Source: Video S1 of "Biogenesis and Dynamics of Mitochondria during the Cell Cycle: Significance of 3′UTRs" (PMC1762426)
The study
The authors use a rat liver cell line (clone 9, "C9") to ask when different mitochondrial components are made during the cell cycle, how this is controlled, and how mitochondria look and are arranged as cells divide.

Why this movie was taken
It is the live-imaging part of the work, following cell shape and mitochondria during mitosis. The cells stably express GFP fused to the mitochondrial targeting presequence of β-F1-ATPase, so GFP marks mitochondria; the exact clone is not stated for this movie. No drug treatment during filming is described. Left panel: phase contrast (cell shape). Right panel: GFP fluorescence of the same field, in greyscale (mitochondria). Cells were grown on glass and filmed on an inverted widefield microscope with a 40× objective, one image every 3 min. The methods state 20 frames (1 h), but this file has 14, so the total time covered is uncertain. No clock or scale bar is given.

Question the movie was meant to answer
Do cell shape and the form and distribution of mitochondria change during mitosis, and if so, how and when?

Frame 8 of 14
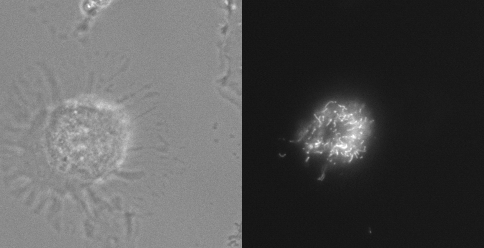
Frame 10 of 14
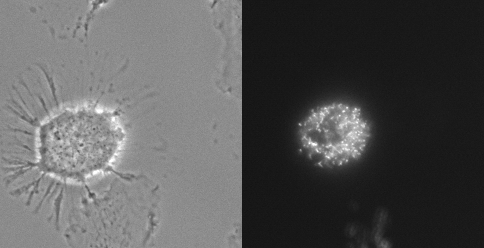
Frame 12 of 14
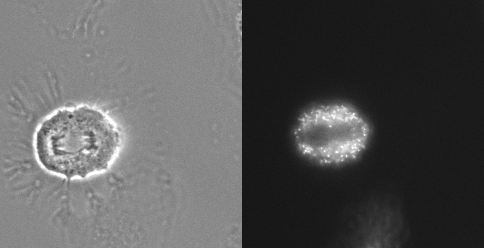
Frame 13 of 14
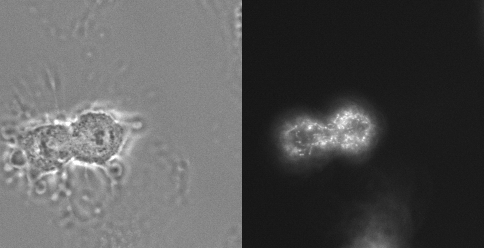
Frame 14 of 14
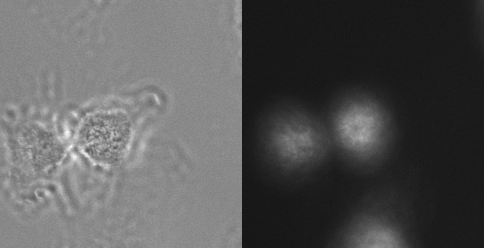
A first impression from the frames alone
An off-centre spindle may foreshadow the smaller mitochondrial share of one daughter. Seen: before anaphase the mitochondria-free zone lies nearer the late-retracting side. At anaphase (frame 12) the chromosome set on that side is roughly half as far from its cortex as the other set (by-eye estimate). Mitochondria are sparse at that pole and cap the opposite one. The dimmer daughter in frames 13-14, estimated earlier at about 41-44% of summed GFP, forms on the sparse side. Inference: a spindle pressed toward one cortex would displace mitochondria from that pole, so the bias would arise from spindle position before the furrow forms, without active sorting. Notes 6 and 8 recorded the sparse pole and the unequal shares separately; the chromosome-to-cortex asymmetry is the possible link. One division, a single focal plane and unequal defocus keep confidence low.

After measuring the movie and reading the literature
Slightly off-centre division, fewer mitochondria in one daughter
In the one dividing rat liver cell filmed, the chromosomes sat slightly nearer the left edge and the left daughter received about 40-42% of the mitochondrial signal, but whether spindle position, daughter size, tilt or chance caused this cannot be told.

This is one division in one movie (1 of 1), in a single widefield plane. The tests that would decide the claim, daughter volumes, z-stacks and many divisions, cannot be run here, so the cause is untested.

What is seen is real but smaller than described. After aligning the two panels (offset 11,-9 px), the left chromosome set at anaphase lies 17-19 px from its cortex and the right set 21-25 px. The ratio is about 0.7-0.9, not one half, and the midplane is 2-5% of a cell length off-centre, barely beyond edge uncertainty. The mitochondria-poor zone opens to the left and the right pole is capped: GFP is 80 over the left chromosomes and 114 over the right. The left daughter then holds about 42% of GFP in frame 13 and 40% in frame 14, after removing a neighbour's glow. The agreement through strong defocus argues against a focus artefact, though moving the frame-13 split by 4 px widens it to 37-47%.

Evidence against the spindle-displacement idea: the dim zone in frame 12 lies 9-13 px left of the chromosome midplane, so shifting a symmetric spindle a few pixels is not enough; a spindle tilted in depth is an alternative. The left daughter also looks smaller, with an estimated 41-43% of volume, so its share may simply follow size.

Evidence against my own reading: outline error gives volume ranges of about 0.3-0.55, so equal daughters are possible. GFP per area is about 20% lower on the left. The dim zone is only 0.5-5 px off-centre in frames 1-7 but 9-14 px off in frames 8-12, so the strong asymmetry arises at rounding and spindle assembly, as the first reader's idea would require. An earlier left-right bias in frames 1-7 proved no stronger than along another axis.

The source paper does not discuss this in the passages read. It calls anaphase mitochondria evenly distributed and segregation stochastic. Figure S3 repeats these frames uncommented. In Figure 5, one anaphase and two telophase fixed cells show no obvious strong inequality by eye. Figures 3 and 4 show no divisions.

Unequal, stochastic shares between cultured sisters were measured in 300 cells (PMC3001896); pre-division asymmetry that is corrected is known in HeLa (PMC4228054); off-centre nuclei with size-proportional shares are known in yeast mutants (PMC10112971). What remains new is a possible link to spindle offset in one cell. I favour ordinary size-related or chance partition, without certainty.

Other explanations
R1. Off-centre spindle displaces mitochondria from the near pole (first reader). About 20% as main cause. For: chromosomes, dim zone and lower-share daughter are on the same side (1 of 1), and dim-zone eccentricity rises from 0.5-5 px to 9-14 px at rounding and spindle assembly, before the furrow. Against: the spindle offset is only 2-5% of cell length. The dim zone is displaced more than the chromosomes: about 9-13 px left of the midplane in frame 12, about 6 px left of the plate in frame 11 (plate read by eye), so shifting a symmetric spindle does not explain it.

R2. Tilted spindle or focal plane makes the left pole look empty and the right covered. About 40% as a contributor (not exclusive of the others). For: GFP is 114 over the right chromosomes and 80 over the left; sharp left and diffuse right phase edge; daughters later at different focus. Against: summed daughter shares stay at 0.40-0.42 through strong defocus, so tilt does not by itself explain the final inequality.

R3. Chance partition of fragments. About 25% as main cause. For 100-200 independent fragments (assumed; 53-66 in-focus puncta detected) the share SD is about 3.5-5%, so 0.41 is about 2 SD from one half, nearer if volumes differ (inference).

R4. Active sorting. Below 5%; no evidence, not excluded by any test.

R5. Glow from the third cell. Excluded as main cause: it adds to the right and was fitted and removed.

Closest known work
Nearest: PMC3001896 (2010, passages read): integrated mitochondrial-YFP in telophase ECV304 daughters (n=300) shows cells generically segregate mitochondria unevenly and stochastically. Same: unequal summed signal between sisters of a cultured mammalian line. Differs: many cells, effect on cycle length, no spindle position. What is left as new is only the suggested link with spindle offset, which is 1 of 1 and untested.

PMC4228054 (Myo19, 2014, passages read): control HeLa cells can be asymmetric before division and regain symmetry; without Myo19 they stay asymmetric. Same: pre-furrow asymmetry. Differs: an actin motor, not spindle offset.

PMC10112971 (fission yeast, 2023, passages read): nuclear positioning errors give unequal daughters with mitochondria in proportion to cell area. Closest to the proposed chain, but yeast mutants and through size.

PMC12706016 (chick neural progenitors, 2025, passages read): unequal mitochondrial volume with near-equal cell volumes; shows that size need not explain inequality; central-spindle asymmetry is proposed there.

PMC12339001 and PMC12322191: abstract openings only. Searches for anaphase membrane elongation and mitotic actin waves did not return the papers I had in mind. In nine searches no paper relating spindle offset to mitochondrial share in mammalian cells appeared.

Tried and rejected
My first draft said the left-right bias predated the spindle; testing four axes and four masks showed frames 1-7 are equally uneven along another axis, so that argument is withdrawn. It also treated the size match as near-decisive; outline error shows equal volumes remain possible. Automatic phase segmentation leaked in frames 11-12. Thread-level registration failed in frames 11-13. The first hole finder jumped to the cell edge in frames 8-9 and was replaced. Puncta counts (53-66) are supporting only. Unequal defocus alone as the cause of the dim daughter was rejected by fits and aperture sums.

